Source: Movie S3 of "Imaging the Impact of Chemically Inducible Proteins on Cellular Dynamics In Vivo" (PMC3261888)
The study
The authors combine a drug-controlled protein tag with long-term intravital confocal imaging of human breast cancer cells growing in shell-less chick embryos. A protein carrying the FKBP destabilization domain (DD) is made constantly but is designed to be degraded by the proteasome unless the small molecule Shield-1 binds the tag.

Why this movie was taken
It tests the system in the living embryo with a simple reporter. MDA-MB-231-luc-D3H2LN (231LN) cells were injected intravenously and left to form micrometastases in the chorioallantoic membrane. They express tdTomato (shown orange-yellow), which fills the cytoplasm and identifies the tumor cells, and zsGreen-DD (green), the tunable reporter. Three panels show different colonies after intravenous injection: vehicle (left), 0.2 µM Shield-1 (middle) and 0.5 µM Shield-1 (right); doses are estimated final concentrations. Each frame is a maximum intensity projection, stated to be 20 min apart; the printed clock runs from 00:00 to 12:00 hrs. Scale bars 25 µm.

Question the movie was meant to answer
How does the zsGreen-DD signal in the tumor cells behave over time after injection, and does it differ between vehicle and the two Shield-1 doses?

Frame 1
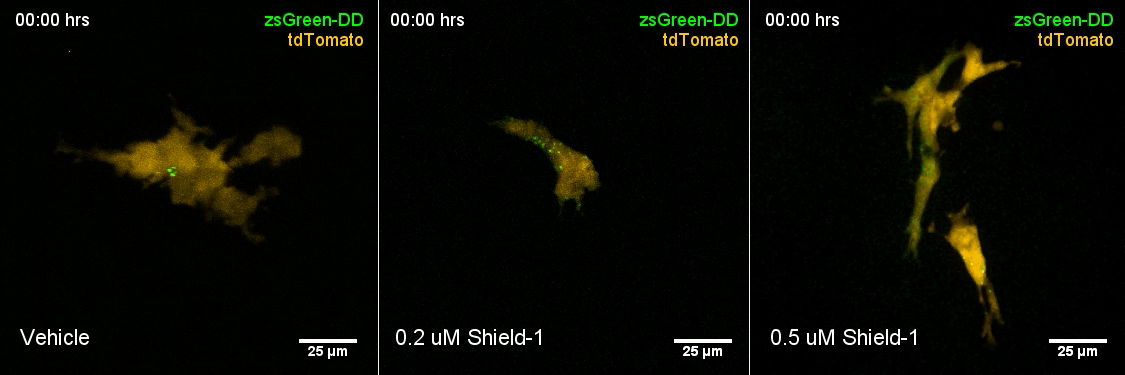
These human breast cancer cells have lodged in the vascularised chorioallantoic membrane of the chick embryo and make two fluorescent proteins. Stable tdTomato fills the cytoplasm and reveals each cell's shape. zsGreen-DD is also made continuously, but its FKBP-derived domain is unstable when unbound, so quality-control machinery should send it to the proteasome. Shield-1 arriving through the embryo's blood should enter the cells, bind and fold that domain, and let newly made zsGreen-DD escape destruction. Its signal therefore reports the balance of synthesis and degradation, and any rise should take hours as protein accumulates and matures. The experiment asks whether it rises, how far with dose, and whether it lasts.

At the start, degradation is keeping pace with synthesis: tdTomato outlines spread, protrusive cells in all three colonies, while zsGreen-DD is scarce. The vehicle colony has one small cluster of puncta and the 0.2 µM cells a scattered row, perhaps aggregates or protein in lysosomes, though autofluorescent granules are possible. Some cells of the 0.5 µM colony already carry a faint diffuse zsGreen-DD signal while neighbours look richer in tdTomato, so incomplete degradation or uneven expression probably gives these cells different baselines. Each colony is thus best compared with its own start.

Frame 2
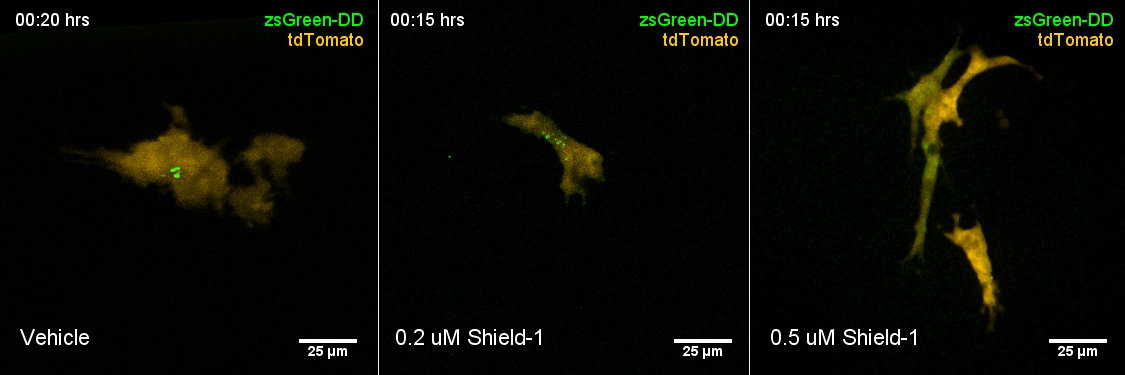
Reporter turnover has not visibly shifted yet, but the cells are already remodelling their edges. In the 0.5 µM colony, diffuse zsGreen-DD stays close to its starting level, and the slightly stronger patch in the elongated cell is too small to call a rise. This fits a system in which Shield-1 must first reach the cells, and newly made protein must then be spared, fold and mature; fifteen minutes is probably too short for that to show. The vehicle cells' puncta persist and regroup without drug, so puncta alone cannot report stabilisation.

Meanwhile, tdTomato shows the long cell in the 0.5 µM colony splaying its tip into a fork and its separate neighbour reshaping its short protrusions. The vehicle colony opens a gap beside its side lobe. Such changes within minutes probably reflect actin-driven protrusion and retraction, and they occur without Shield-1. The vehicle clock reads 20 min but both Shield-1 clocks 15, so rates should follow each colony's own clock.

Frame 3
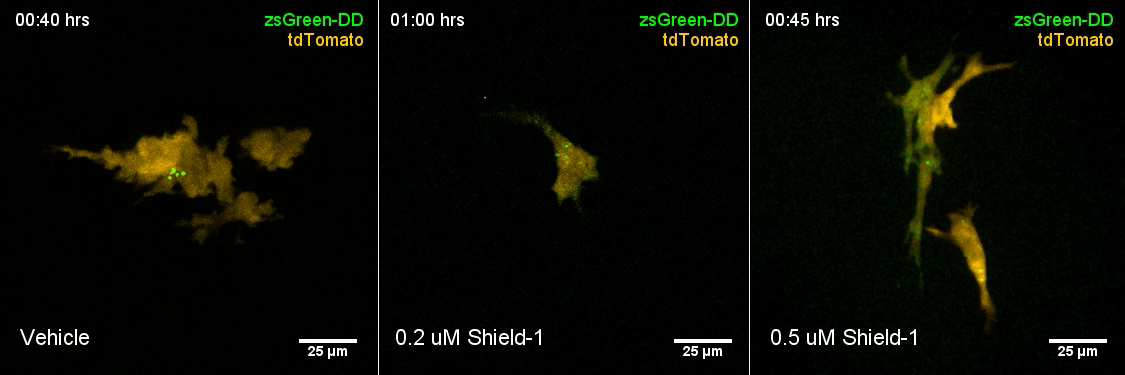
Shield-1 may be starting to tip the reporter's balance toward accumulation. By 45 min, the zsGreen-DD-positive cell in the 0.5 µM colony has a stronger diffuse signal through its body and processes, while its tdTomato-rich neighbours do not change. The background also brightens in this step, so part of the gain could be imaging. If real, this is the first newly made protein escaping the proteasome, showing earliest where synthesis or baseline was already highest. The 0.2 µM cell also gains a little diffuse zsGreen-DD through its body by 1 h, over an unchanged background. Its tdTomato fades in the thinning end but not in the body, so this looks like early, weak accumulation rather than loss of tdTomato. Vehicle cells show only their persistent puncta, with no diffuse rise.

Remodelling continues with or without drug. The vehicle side lobe has parted into two ragged pieces, probably separate cells or lobes still joined by processes too thin to see. The 0.2 µM cell gathers its body at one end, drawing the other into a thin tail, and the greener 0.5 µM cell sprouts new side branches.

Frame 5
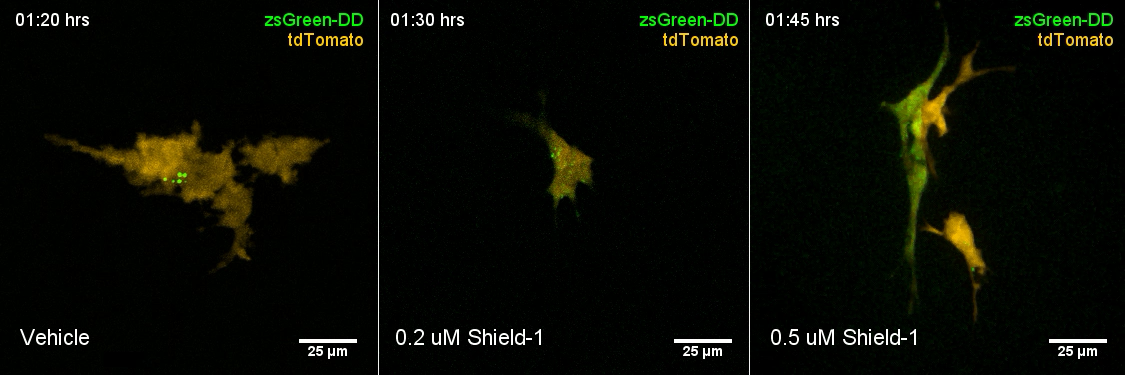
Shield-1 now appears to be winning against degradation in the 0.5 µM colony. Between 1:15 and 1:45, diffuse zsGreen-DD climbs clearly through the bodies and processes of the cells that started with some signal, strengthening the earlier hint. A diffuse gain fits newly made, drug-bound protein accumulating in the cytoplasm. The tdTomato-rich neighbours barely respond although they share the same tissue, so low reporter expression is a likelier reason than poor drug delivery, though uptake could also differ. Vehicle cells gain no diffuse signal and keep only their puncta. The 0.2 µM cell keeps the small diffuse gain it showed at 1 h and adds slightly to it by 1:30, while its tdTomato holds steady. The lower dose therefore seems to rescue some protein too, more faintly.

Shape changes continue in all three colonies. A separated vehicle piece rejoins the main mass and lengthens. The zsGreen-DD-positive 0.5 µM cells extend a long upper process and lose side branches, and the separate cell thins its tail.

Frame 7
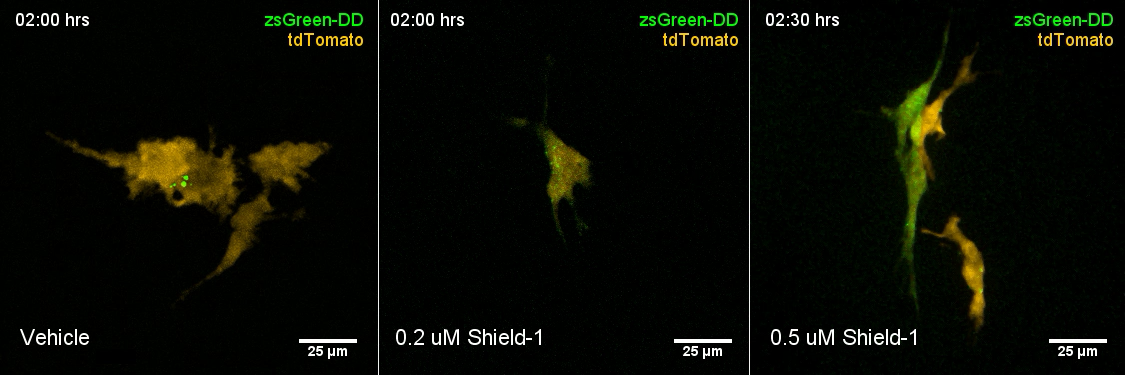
Shield-1 is still letting protein accumulate in the responsive 0.5 µM cells. Diffuse zsGreen-DD strengthens again by 2:30, most clearly in the upper body, as expected if rescued protein is still being made faster than it is lost. The tdTomato-rich neighbours stay low, so the split between cells persists. The 0.2 µM cell continues a slower rise through its body and thin processes to 2:00. Its tdTomato and the background stay steady, so weak rescue at the lower dose is now the best reading. Vehicle cells gain no diffuse signal.

The separate 0.5 µM cell now moves its bulk: between 2:00 and 2:30 its body shifts into the thin process, which thickens and leaves a narrow stalk and side branch behind. What I called its tail was therefore probably a leading process, with actomyosin contraction perhaps driving the body forward. Without drug, a vehicle lobe also narrows into a spindle and pulls away from the main mass, so motility does not depend on Shield-1.

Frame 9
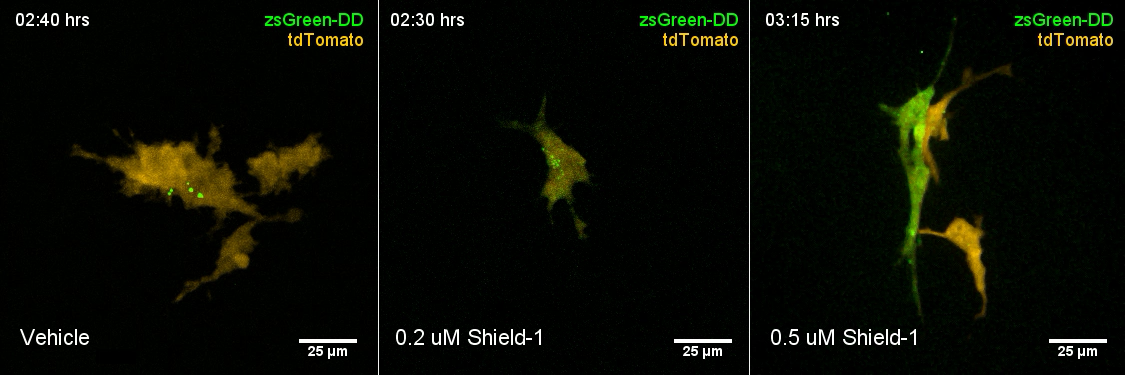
Accumulation continues in the responsive 0.5 µM cells. Diffuse zsGreen-DD climbs again by 3:15 and strengthens through the upper bodies and the long lower process, while tdTomato and the background hold steady, so rescue still outpaces loss three hours after injection. The adjacent and separate tdTomato-rich cells remain low, keeping the cell-to-cell split. The 0.2 µM cell gathers puncta on one side of its body, and between them its diffuse signal also keeps rising to 2:30. Vehicle puncta persist and spread apart without any diffuse rise, so the diffuse gain at 0.2 µM points to weak stabilisation rather than to granules.

The separate 0.5 µM cell extends its thin process until it meets the zsGreen-DD-positive cell's lower process, at least in projection. Its bulk gathers behind that process while its rear tapers, probably through traction and rear contraction. In vehicle, the main mass retracts one long arm and stretches toward the spindle-shaped cell, whose tail shortens.

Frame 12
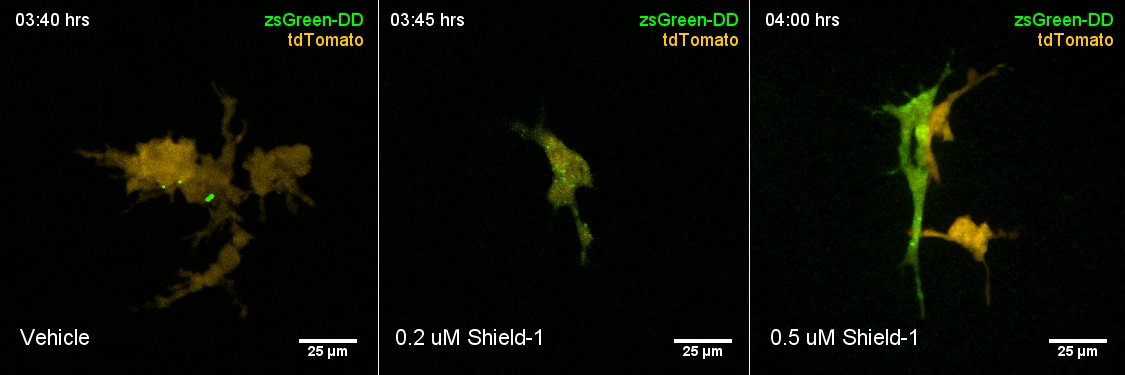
Rescue and loss of zsGreen-DD may be coming closer to balance in the responsive 0.5 µM cells. Their diffuse signal stays high from 3:15 to 4:00 but gains little more than the frame-to-frame variation, so accumulation is slowing, although a small continuing rise cannot be excluded. Their tdTomato-rich neighbours still do not respond. The 0.2 µM cell clearly gains diffuse zsGreen-DD through its body and lower process: the signal steps up by 3:00 and levels off by 3:45, with tdTomato nearly steady and no brightening of the background. The lower dose therefore stabilises the reporter too. In vehicle, three puncta close up into one elongated cluster with no diffuse gain, as expected if granules cluster or fuse while degradation continues.

The vehicle main mass now looks like at least two cells: a dimmer one beside the compact, tdTomato-brighter one pushes out a long process and a fan of branches. The spindle cell withdraws its upper arm, then re-extends. The separate 0.5 µM cell rounds up, thins its rear to a thread and sprouts a process opposite its contact, perhaps repolarising.

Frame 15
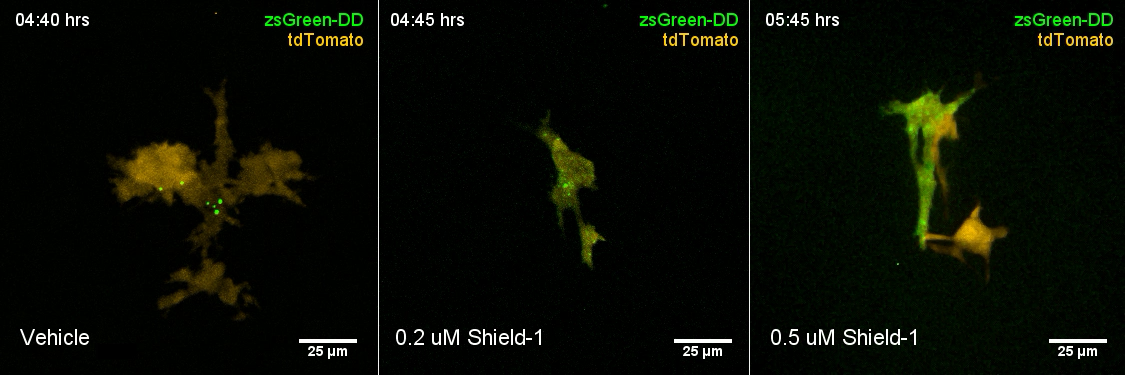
Accumulation in the responsive 0.5 µM cells has peaked. Their diffuse zsGreen-DD is highest at 4:15, then is lower by roughly a sixth at 5:15 and no higher at 5:45, while tdTomato barely changes. The background brightens over the same hour, so a weaker imaging setting is not the obvious cause. Loss has probably started to exceed rescue, perhaps as Shield-1 falls, although cell overlap and focus could add to it. The separate tdTomato-rich cell still does not respond. The 0.2 µM cell holds its diffuse signal at a plateau to 4:45, while vehicle cells gain none. The vehicle's elongated punctum resolves into several, so reversible clustering or vesicle movement now seems likelier than the fusion I suggested.

The longest zsGreen-DD-positive process withdraws until its tip lies near the contact with the separate cell, probably by actomyosin contraction and loss of adhesion. That cell becomes star-shaped and sends a second process toward the same place. The 0.2 µM cell swells the end of its lower process into a triangular body on a thin stalk. In vehicle, the brighter cell withdraws its long arm, and the spindle cell shortens into a ragged, branched form.

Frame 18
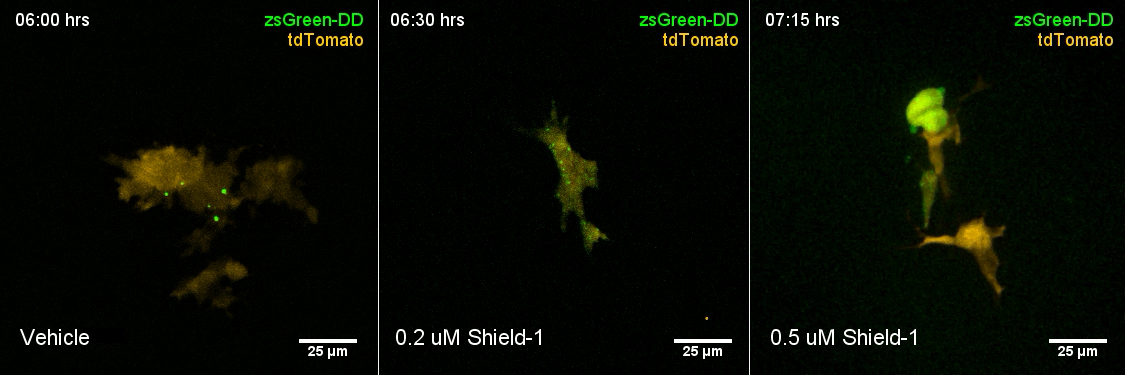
The responsive cells in the 0.5 µM colony abruptly give up their spread shape. Between 5:45 and 6:15 they withdraw side processes and round up, while the long process thins to a beaded thread. By 7:15 two smooth lobes lie pressed together across a cleft, with small blebs at their edges and a zsGreen-DD-positive spindle left below, no longer visibly connected. Rounding followed by a cleft could be division, but no chromosomes are marked. Two contracting neighbours, or blebbing and fragmentation of dying cells, fit too. zsGreen-DD and tdTomato brighten together in the lobes, without a lasting increase in the zsGreen-DD summed over them, so cytoplasm gathering into thicker bodies explains the gain better than renewed stabilisation.

The separate tdTomato-rich cell loses its apparent contact as the process withdraws, then extends a thick arm away from it, still with little zsGreen-DD. The 0.2 µM cell has begun to lose diffuse zsGreen-DD, down by about a fifth from 4:45 to 6:30, while its puncta spread along the body. Vehicle cells retract their upper process and dim in tdTomato by about a third, perhaps as they thin or leave focus, yet still show only puncta.

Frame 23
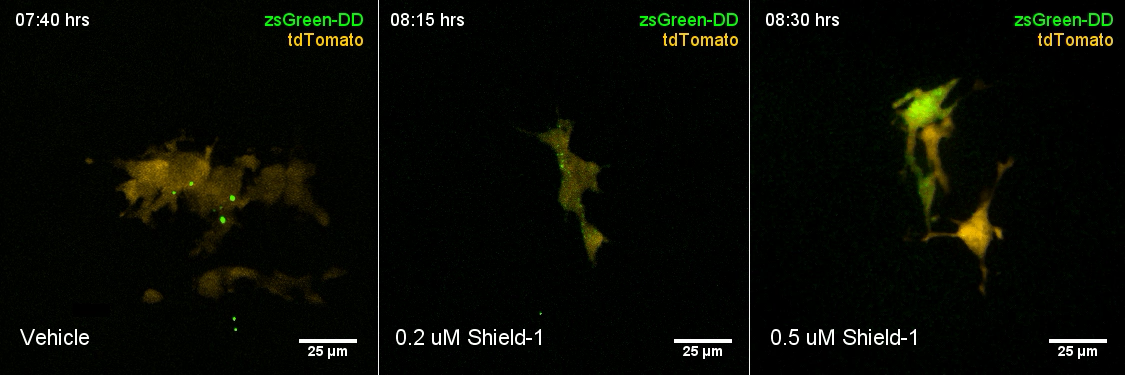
The two zsGreen-DD-positive lobes in the 0.5 µM colony recover, which makes death unlikely. They separate across a clearer cleft at 7:30, put out pointed processes by 7:45, then flatten and overlap into a branched mass by 8:30. Rounding, cleavage and respreading within about two hours favours division, though two neighbours contracting and relaxing together remains possible. Their zsGreen-DD stays bright to 8:00, then drops in one step at 8:15. The background more than halves in that step while tdTomato barely changes, so imaging probably contributes and neither thinning nor true loss can be read from it alone. The spindle reappears joined to the upper mass by a beaded strand from 7:30, so it was probably an attached process rather than a fragment.

The separate tdTomato-rich cell withdraws its thick arm, regains apparent contact with the spindle, and grows new processes on opposite sides, still with little zsGreen-DD. In the 0.2 µM cell, diffuse zsGreen-DD falls steadily to about half its highest level by 8:15. Its tdTomato and background hold steady, so degradation is regaining control there, probably as Shield-1 falls. The lower vehicle cell stretches into a long, uneven arc and leaves a small round body behind, and the vehicle cells still gain no diffuse signal.

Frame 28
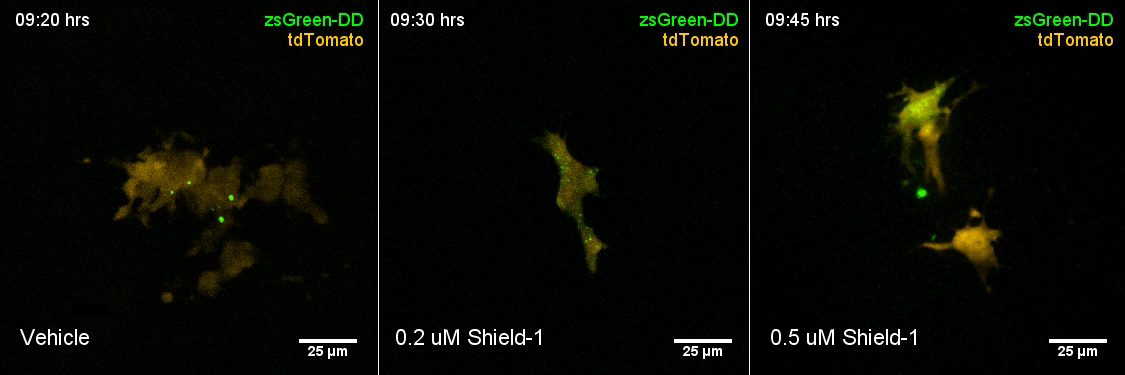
Degradation is probably regaining the upper hand in the responsive 0.5 µM cells. From 8:30 to 9:45 diffuse zsGreen-DD fades in the upper mass, which shifts toward tdTomato. Falling Shield-1 would expose the domain to the proteasome again, although continued spreading or cell overlap could contribute.

The spindle below beads at 8:45, detaches, and by 9:00 has collapsed into a round body that shrinks and brightens in zsGreen-DD while losing most of its tdTomato. I called it an attached process; it now behaves like a process fragment or a small dying cell. Its zsGreen-DD is probably concentrated or aggregated, so this bright dot is not evidence of renewed stabilisation.

The separate tdTomato-rich cell withdraws its upper arm to a thread and becomes more compact, still without responding. The 0.2 µM cell keeps weak diffuse signal and scattered puncta, with no clear trend. In vehicle, the lower arc-shaped cell shortens into a lobed body nearer the main mass by 9:00, again without diffuse zsGreen-DD.

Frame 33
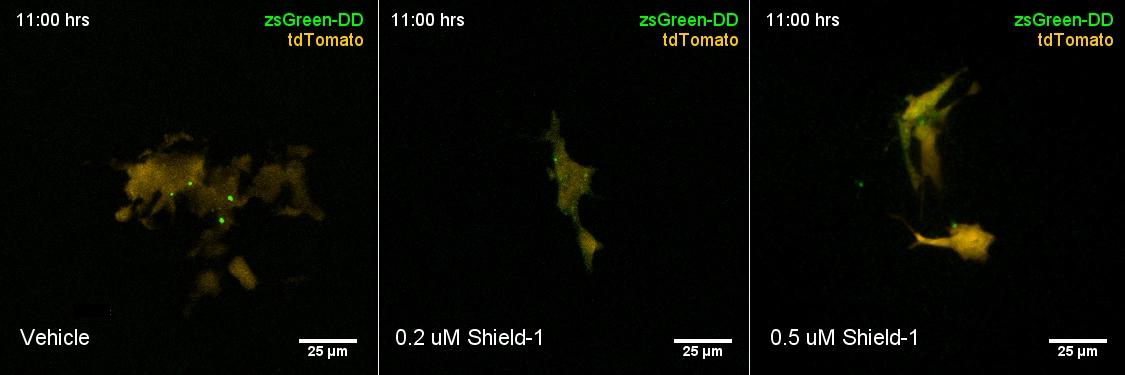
Degradation continues to overtake rescue in the responsive 0.5 µM cells. From 9:45 to 11:00 diffuse zsGreen-DD fades until the upper mass is mostly tdTomato, though some remains in its processes. By 10:30 zsGreen-DD has fallen by about a third and tdTomato by only a tenth. Thinning or dilution by division should lower both proteins, so this favours selective zsGreen-DD loss, probably as Shield-1 falls; bleaching could add to it. By 11:00 tdTomato dims too, so thinning or focus contributes to the last step. The 0.2 µM cell draws its upper end into a narrow process, its weak diffuse signal nearly steady while its puncta become fewer. Vehicle puncta persist without diffuse gain, while the lower cell mass parts into two bodies.

The detached zsGreen-DD body is still bright at 10:00 but is gone from its place by 10:15. A dimmer dot then appears near the separate cell and lies against its edge by 10:45, while another drifts away, fitting dispersing debris. Whether that cell engulfs it is unclear. The cell withdraws its other arms by 11:00 and keeps one long process, probably polarising.

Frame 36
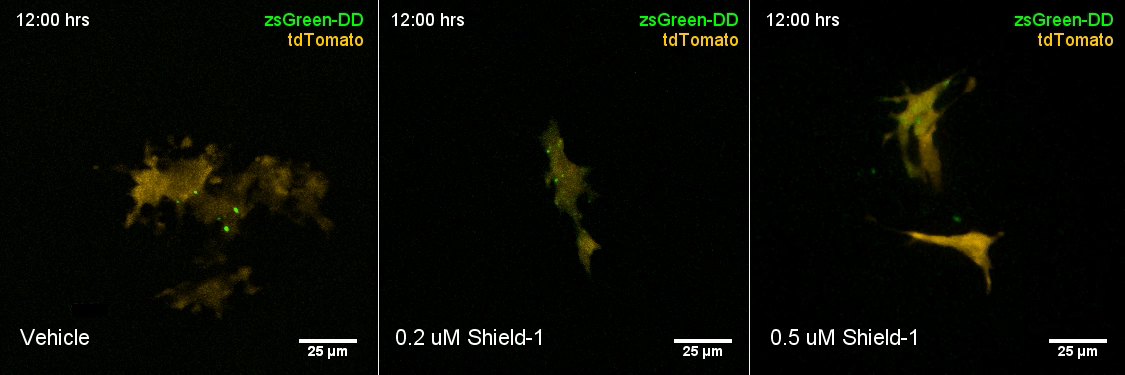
Degradation brings zsGreen-DD back to about its starting level in the formerly responsive 0.5 µM cells. From 11:00 to 12:00 their diffuse signal falls by roughly another third while tdTomato holds, leaving only weak diffuse zsGreen-DD and a few granules. The rise was therefore transient: it built over about four hours, peaked near 4:15, slipped, and faded most clearly after 8:30, probably as Shield-1 was cleared or diluted. The 0.2 µM cell followed a smaller, similarly timed rise and fall. It now holds a little diffuse signal above its start and a few puncta, without a clear trend, and vehicle never gains diffuse signal. This fits stronger stabilisation at the higher dose, although each dose is one colony with its own baseline.

The debris dot leaves the separate cell's edge by 11:30 and stays outside, arguing against engulfment. That cell sprouts new processes opposite its long one and ends three-pointed, so the polarity I suggested was not stable. The two lower vehicle bodies spread into one ragged mass by 11:40, still remodelling without drug.

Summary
These breast cancer cells make zsGreen-DD continuously, and the proteasome is expected to remove it unless Shield-1 binds and stabilises its domain. Diffuse zsGreen-DD therefore reports the balance of synthesis and degradation, while stable tdTomato reveals cell shape. At 0:00 degradation dominates: vehicle and 0.2 µM cells show mainly puncta, although some 0.5 µM cells already have faint diffuse signal. Those cells accumulate zsGreen-DD clearly by 1:45, peak at about 4:15 and are lower by roughly a sixth at 5:45, while tdTomato barely changes. Around 6:15–7:15 they round up, and both reporters brighten as cytoplasm gathers into thicker bodies. They respread by 8:30, then zsGreen-DD fades to about its starting level by 12:00, probably because Shield-1 was cleared or diluted. The 0.2 µM cell follows a smaller, similarly timed course: its diffuse signal rises from about 1:00, holds a plateau at about 3:00–5:00 and falls to half by 8:15. Vehicle cells never gain one. Cells in all three colonies extend, retract and reshape throughout, so this motility does not require Shield-1.

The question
The movie answers largely, for one colony per condition. At 0.5 µM, zsGreen-DD rises and falls: faint at 0:00, clearly higher at 1:45, highest at 4:15, fading after 8:30 and back near its start at 12:00. This transient response is clear, but only in some cells; rounding inflates the brightness around 6:15–8:00, and changes in background make the steps at 0:45 and 8:15 uncertain. At 0.2 µM the rise (0:00 against 3:45) and fall (4:45 against 8:15) are smaller but consistent, over a steady background. Vehicle cells keep puncta without diffuse gain from 0:00 to 12:00. The order supports dose dependence but cannot establish it, because each condition is one colony with its own baseline. In the companion culture movie (S1), cells given 1.0 µM Shield-1 keep brightening for about 22 h, so the fading here probably reflects the embryo's handling of the drug. Shield-1 levels and degradation are not measured, so clearance remains inferred.

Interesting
1. Neighbouring cells at 0.5 µM respond very differently: those with faint starting zsGreen-DD accumulate it, while tdTomato-rich neighbours do not visibly change. Low reporter expression probably explains this better than poor delivery, since cultured cells given Shield-1 in S1 also brighten unequally; the split is clear, its cause uncertain. Sorting cells by reporter mRNA and blocking the proteasome would separate expression from drug uptake.

2. zsGreen-DD-channel puncta persist and regroup in vehicle cells, and vehicle cells in culture (S1) show them too. They could be aggregates of tetrameric zsGreen, protein in lysosomes, or autofluorescent granules. Their persistence is certain, their identity unknown. Cells lacking zsGreen-DD, a lysosome marker and a monomeric reporter would distinguish these.

3. The responsive 0.5 µM cells round up, form a cleft by 7:15 and respread by 8:30, while a spindle below detaches and collapses by 9:00. Division that leaves behind a process fragment is plausible, with moderate confidence; two contracting neighbours or a small dying cell are alternatives. A histone marker, a membrane label and a caspase reporter, imaged in three dimensions, would test this.

